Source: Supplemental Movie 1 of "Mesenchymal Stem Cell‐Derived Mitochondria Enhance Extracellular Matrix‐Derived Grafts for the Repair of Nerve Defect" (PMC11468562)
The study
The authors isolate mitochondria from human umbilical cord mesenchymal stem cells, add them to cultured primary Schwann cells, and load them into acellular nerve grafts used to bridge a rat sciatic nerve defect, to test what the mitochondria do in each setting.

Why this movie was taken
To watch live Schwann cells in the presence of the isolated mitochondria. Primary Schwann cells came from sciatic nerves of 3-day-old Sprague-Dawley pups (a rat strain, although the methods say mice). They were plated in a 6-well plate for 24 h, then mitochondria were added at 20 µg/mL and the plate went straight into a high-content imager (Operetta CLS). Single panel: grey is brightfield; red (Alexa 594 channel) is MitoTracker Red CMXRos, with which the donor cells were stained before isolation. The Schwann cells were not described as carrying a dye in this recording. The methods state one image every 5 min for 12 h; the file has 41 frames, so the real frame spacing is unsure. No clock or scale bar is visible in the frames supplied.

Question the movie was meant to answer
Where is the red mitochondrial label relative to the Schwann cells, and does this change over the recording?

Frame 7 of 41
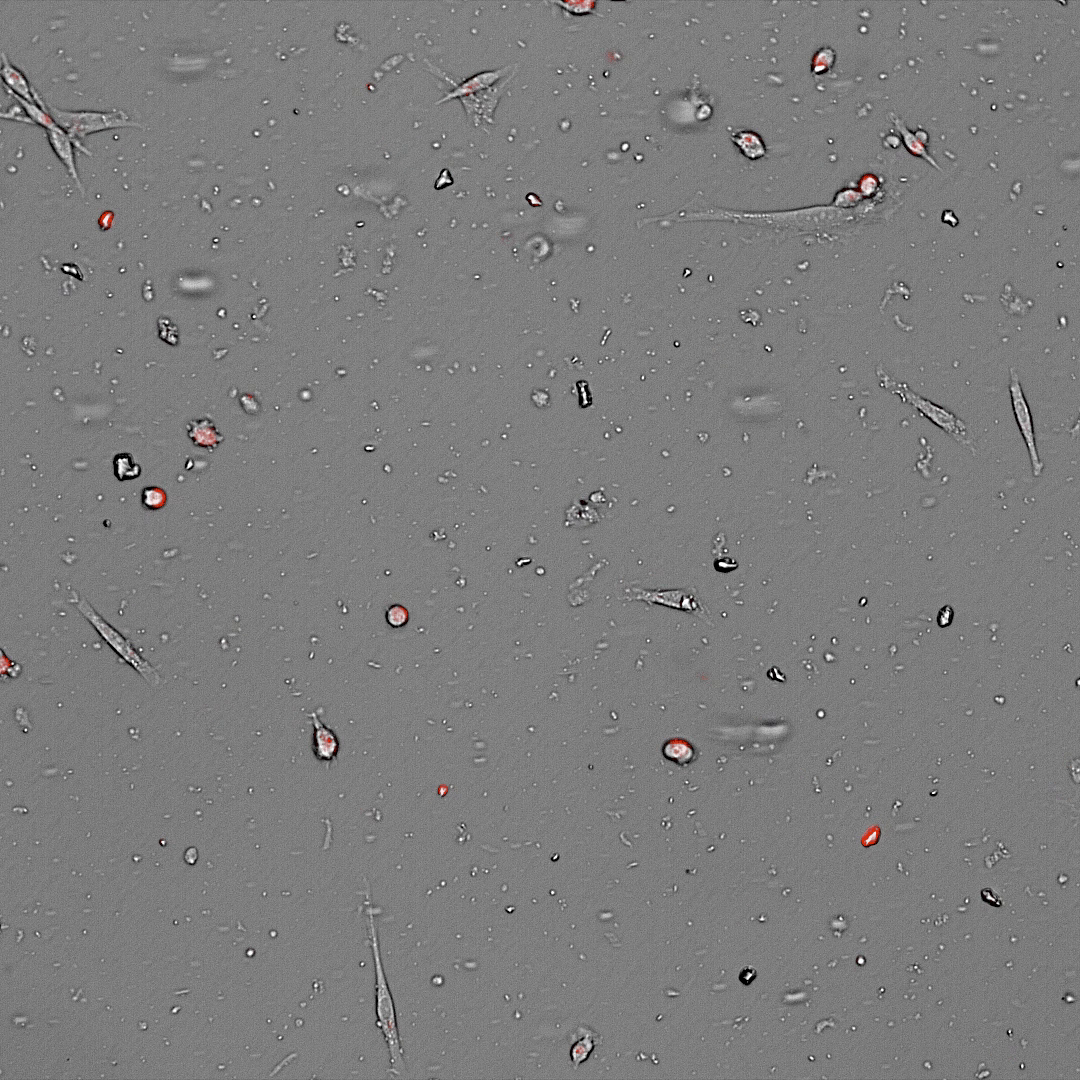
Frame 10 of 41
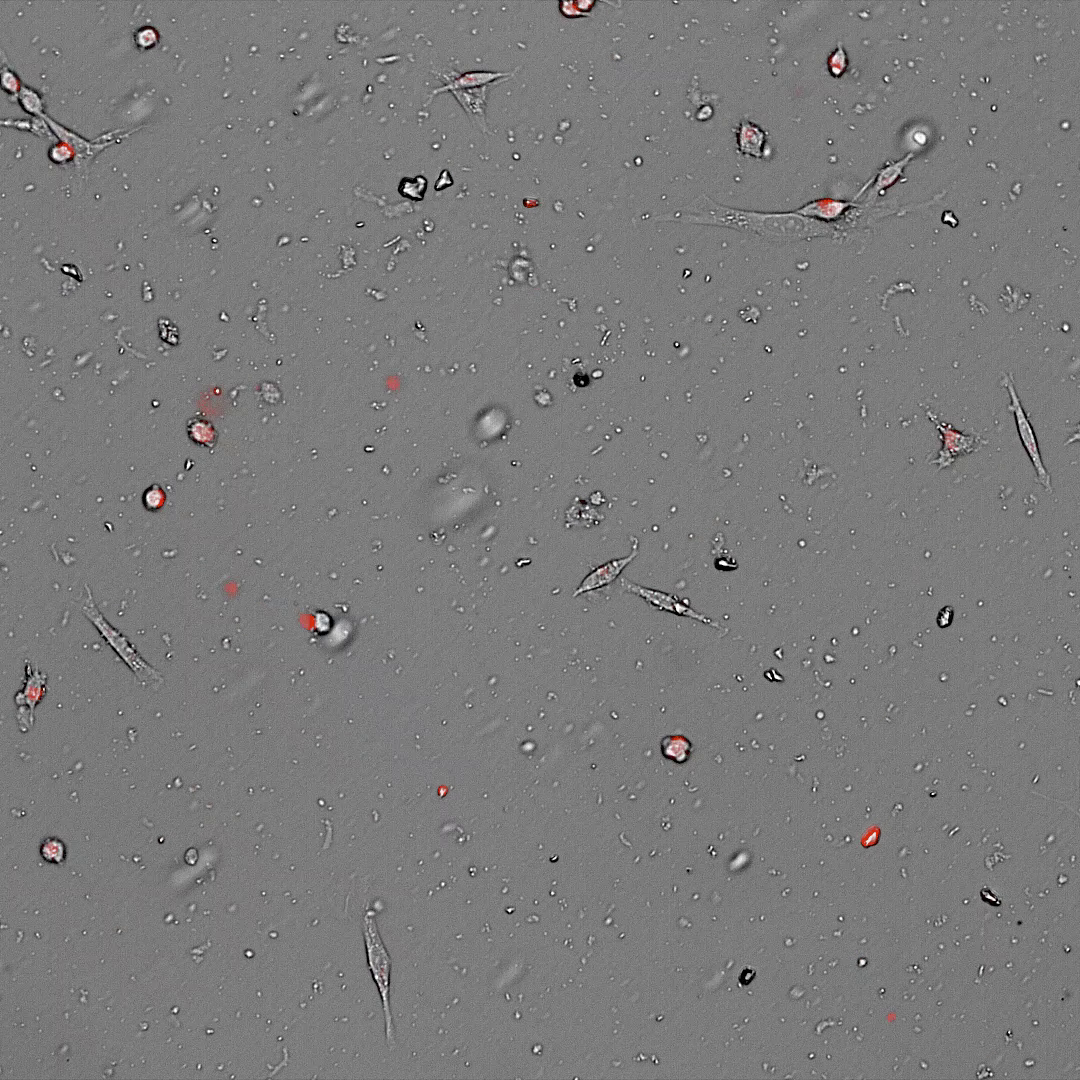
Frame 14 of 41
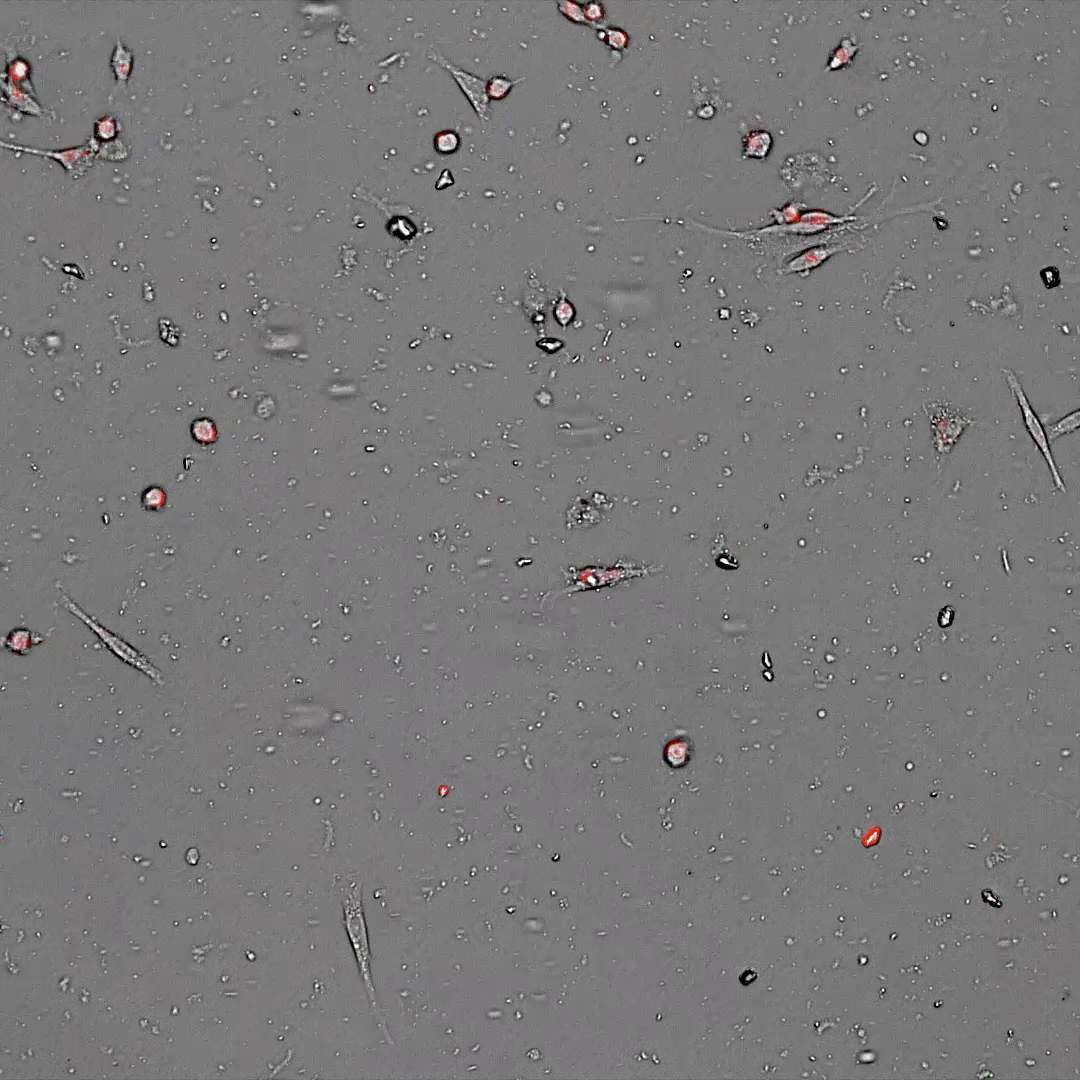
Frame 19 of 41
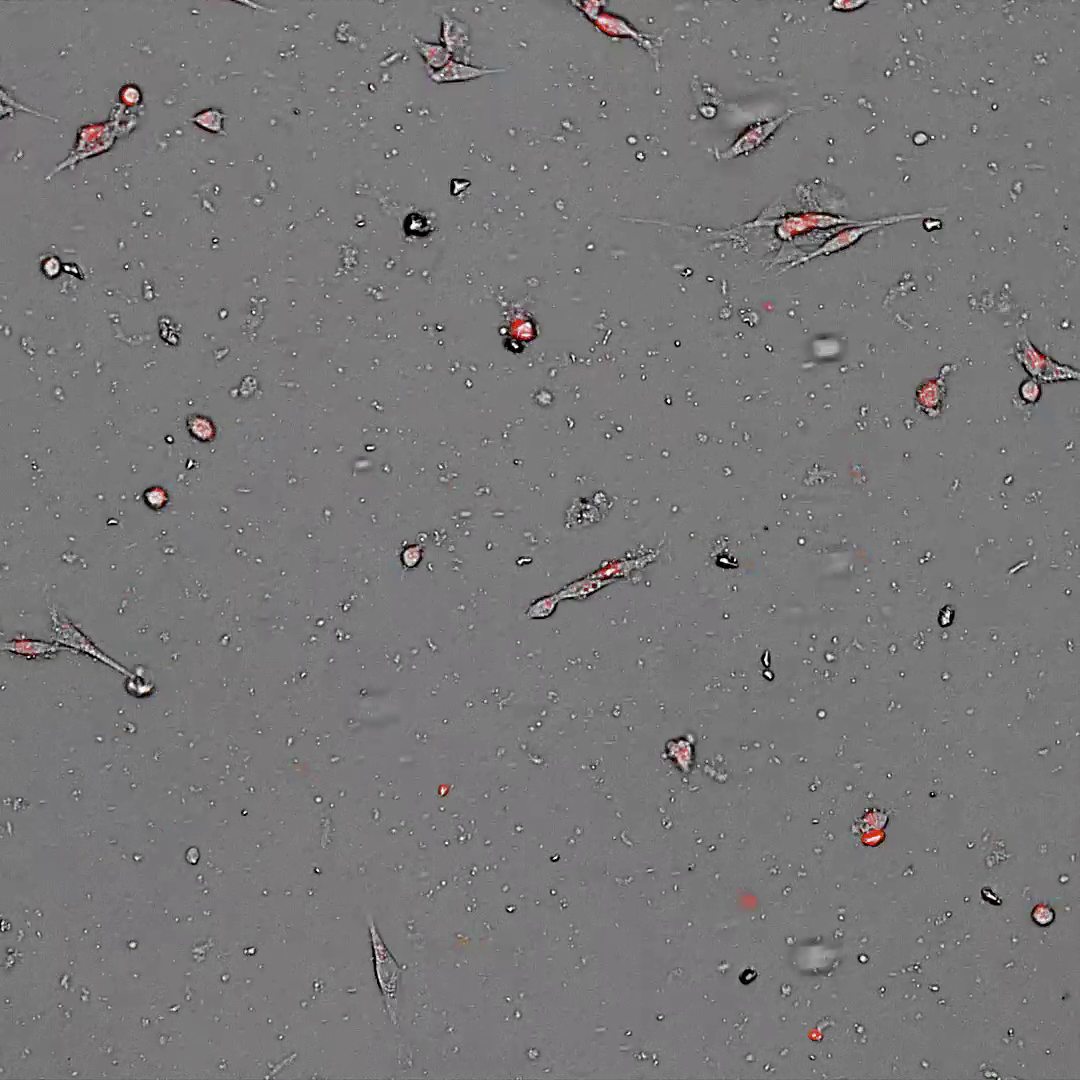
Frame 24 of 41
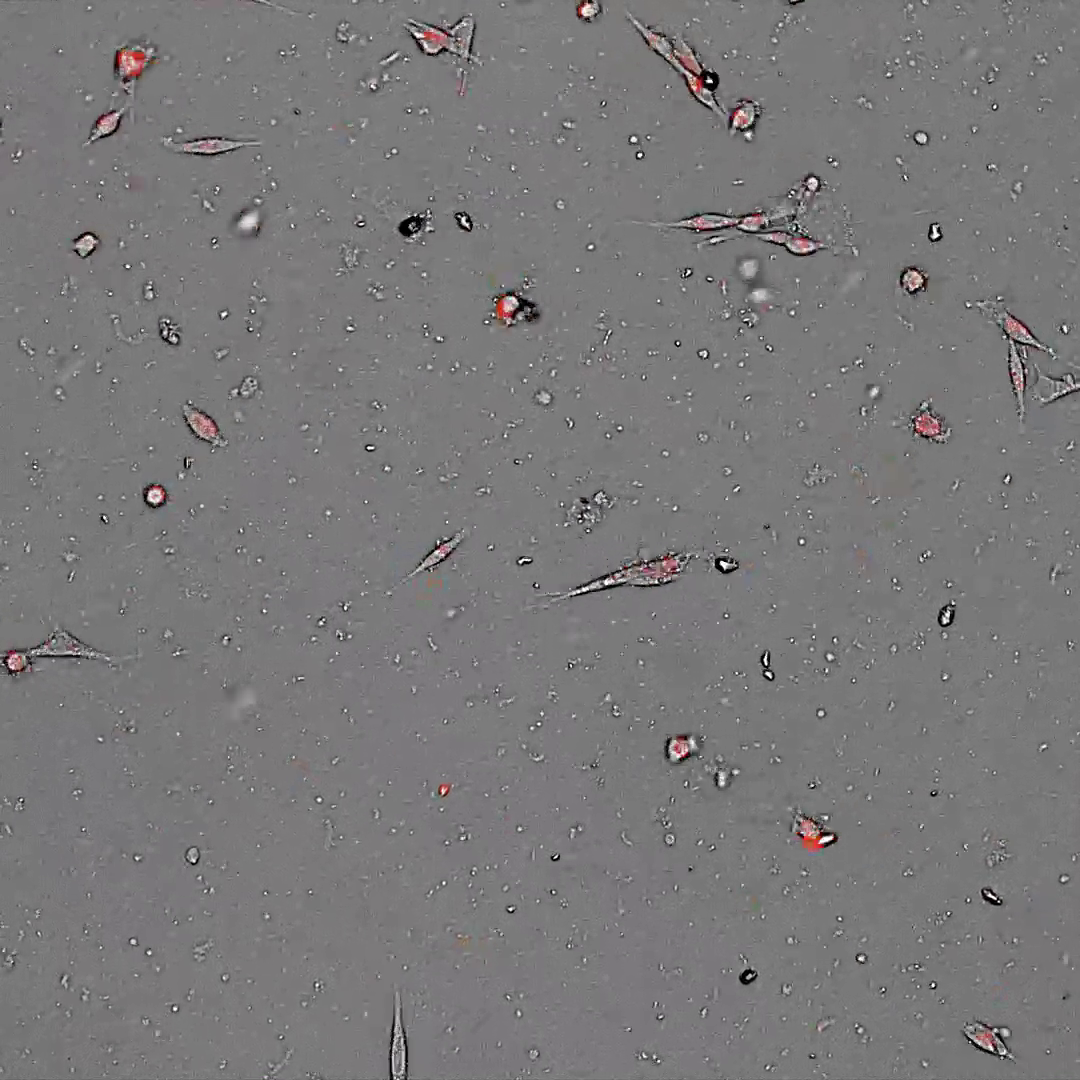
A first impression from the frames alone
A mobile labelled aggregate gathers cells and refractile debris, moves to a second debris site and stays there. Seen: a granular, ring-like body appears by frame 7 and shifts down the field. A labelled round cell is beside it at frame 12. A dark rod-like particle, static through frame 9, changes appearance at frame 10 and moves stepwise toward them, joining by frames 15-17 as the label becomes compact and intense. The mass is poorly focused in frames 18-22, is next to another labelled round body at frames 28-29, compacts at frame 31, moves in frames 33-35, and then stays with a second pair of dark particles to frame 41. The notes describe only the late part, as a loose body. Inference: this could be a scavenging cell, perhaps a contaminating macrophage or a phagocytic Schwann cell, pulling in debris and labelled cells. It could also be a sticky floating clump. A professional phagocyte in the culture would matter because it could concentrate donor label without any Schwann cell uptake.

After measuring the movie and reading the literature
Dye-labelled cells appear to drag dark debris
In this one movie four of eight dark debris particles were displaced or lost, all where red-labelled cells came close, but three of the four began moving before labelled cells reached them, so cell dragging is likely yet mixed with passive movement, and the cells' identity is unknown.

What cannot be tested comes first: this is one field with no cell-type stain, no depth information, no inhibitor and no control movie. Ingestion, mechanism and cell identity are therefore untested.

The reader's sequence is largely in the pixels, but it is several meetings and not one travelling aggregate. A pale, unlabelled granular body moves down the field from frame 7; a labelled cell is beside it at frame 12 and becomes spindle-shaped. A dark rod, still for nine frames, then travels 83 px towards them. Compact red appears at frame 17, a second labelled cell joins at frames 28-31, and the body reaches the upper debris pair at frames 35-36 and stays. Nearby specks do not share the motion, so flow is not the cause.

Of eight persistent red-free dark objects, four were displaced or lost and four stayed put. Labelled cells came to the first four and never closer than 36 px to the other four. Steps above 6 px occurred in 33 of 48 intervals near label and 20 of 219 away from it, though these are repeated measures of few objects. One further red particle was dragged by a labelled cell and then dropped, and another dark particle was taken onto a labelled chain and is no longer visible.

Several measurements go against the reading. The rod's first steps came with detected label 42 px or more away, and the triangle and the particle at (950,219) also began moving without label near. The triangle wandered at random, and joined its partner before the red mass arrived; the red mass itself moved no straighter than chance. A granular heap seemed to vanish under a labelled cell, and 8 of 11 label-contacted landmarks were lost against 3 of 53 others. But two of those eight are cells, and faint texture is also lost after blurred floaters pass, 22% against 32% after cells, in the heavily compressed late frames. I no longer treat vanishing pale debris as proof of clearance.

The inference I keep, at about 65%, is that some label-bearing cells stick to and drag debris, alongside passive tumbling. A macrophage is one possibility; phagocytic Schwann cells are known, and carried-over donor cells are possible. The mass holds at most 14% of thresholded red, so it does not dominate donor label.

The paper passages and figures examined, including Figures 1, 2 and 4 and the supplement, do not mention this. The nearest work I opened is PMC7642263; only the setting is new. The use is a caution: some red may come from debris handling or dye transfer.

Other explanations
R1. Passive tumbling, settling or knocks from floaters, sometimes with sticking (about 35% as main cause). FOR: early movement of rod, triangle and (950,219) with label over 40 px away; wandering triangle; mass path not directed; red cells themselves may simply settle onto debris. AGAINST: specks static; 20 of 219 label-far steps moved against 33 of 48 label-near (not independent); the red particle was dragged in contact and then stopped when left.
R2. An unlabelled or faintly labelled cell process moved the rod before red was near. Possible: a faint line of dots at f11-14 and the pale body itself; below what can be claimed.
R3. Contaminating macrophage. No purity marker for the filmed cells was found in the methods. Spindle-shaped cells also contact debris; Schwann cells are known phagocytes. Undecidable.
R4. Intact donor cells carried over. Cell-sized red bodies are present at frame 1; actin and GAPDH bands in the isolate; documented with another protocol. Not excluded.
R5. Leaked or contact-transferred dye. Explains red, not movement.
R6. Compression. Explains a substantial share of pale-texture loss and the offset red patch at f20-22; does not explain large dark particles changing place.

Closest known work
Nearest: PMC7642263 (passages read), time-lapse of Schwann cells and macrophages engulfing labelled necrotic cells, glia slower. Same: debris uptake in Schwann cultures over hours. Differs: added targets, known identity, internalisation confirmed. Left as new here: only the setting, debris contact and dragging by label-bearing cells in an isolated-mitochondria uptake movie.
PMC8060502 (passages read): review; cultured Schwann cells ingest beads, myelin and debris, reports from 1945.
PMC10917768 (passages read): MitoTracker Red signal transfers by contact without mitochondria. PMC13030966 (passages read): MitoTracker reaches neurons without mitochondrial transfer.
PMC10426050 (passages read): intact cells contaminate a filtered mitochondrial isolate.
Other search hits seen as titles and openings only.

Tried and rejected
Bulk flow or stage drift: rejected. Red mass gathering the second debris pair: rejected. One object concentrating most donor label: rejected, at most 14% of thresholded red. Directed travel of the red mass from path statistics: not supported. Field-wide landmark loss as proof of clearance: 8 of 11 against 3 of 53, but withdrawn as proof because 2 of the 8 are cells and floater crossings also lose texture. Pale heap as decisive evidence of clearance: downgraded for the same reason. Small red-edged particle at (534,200), gone after f10: not traceable. Process between body and rod: only a line of dots, not claimed.

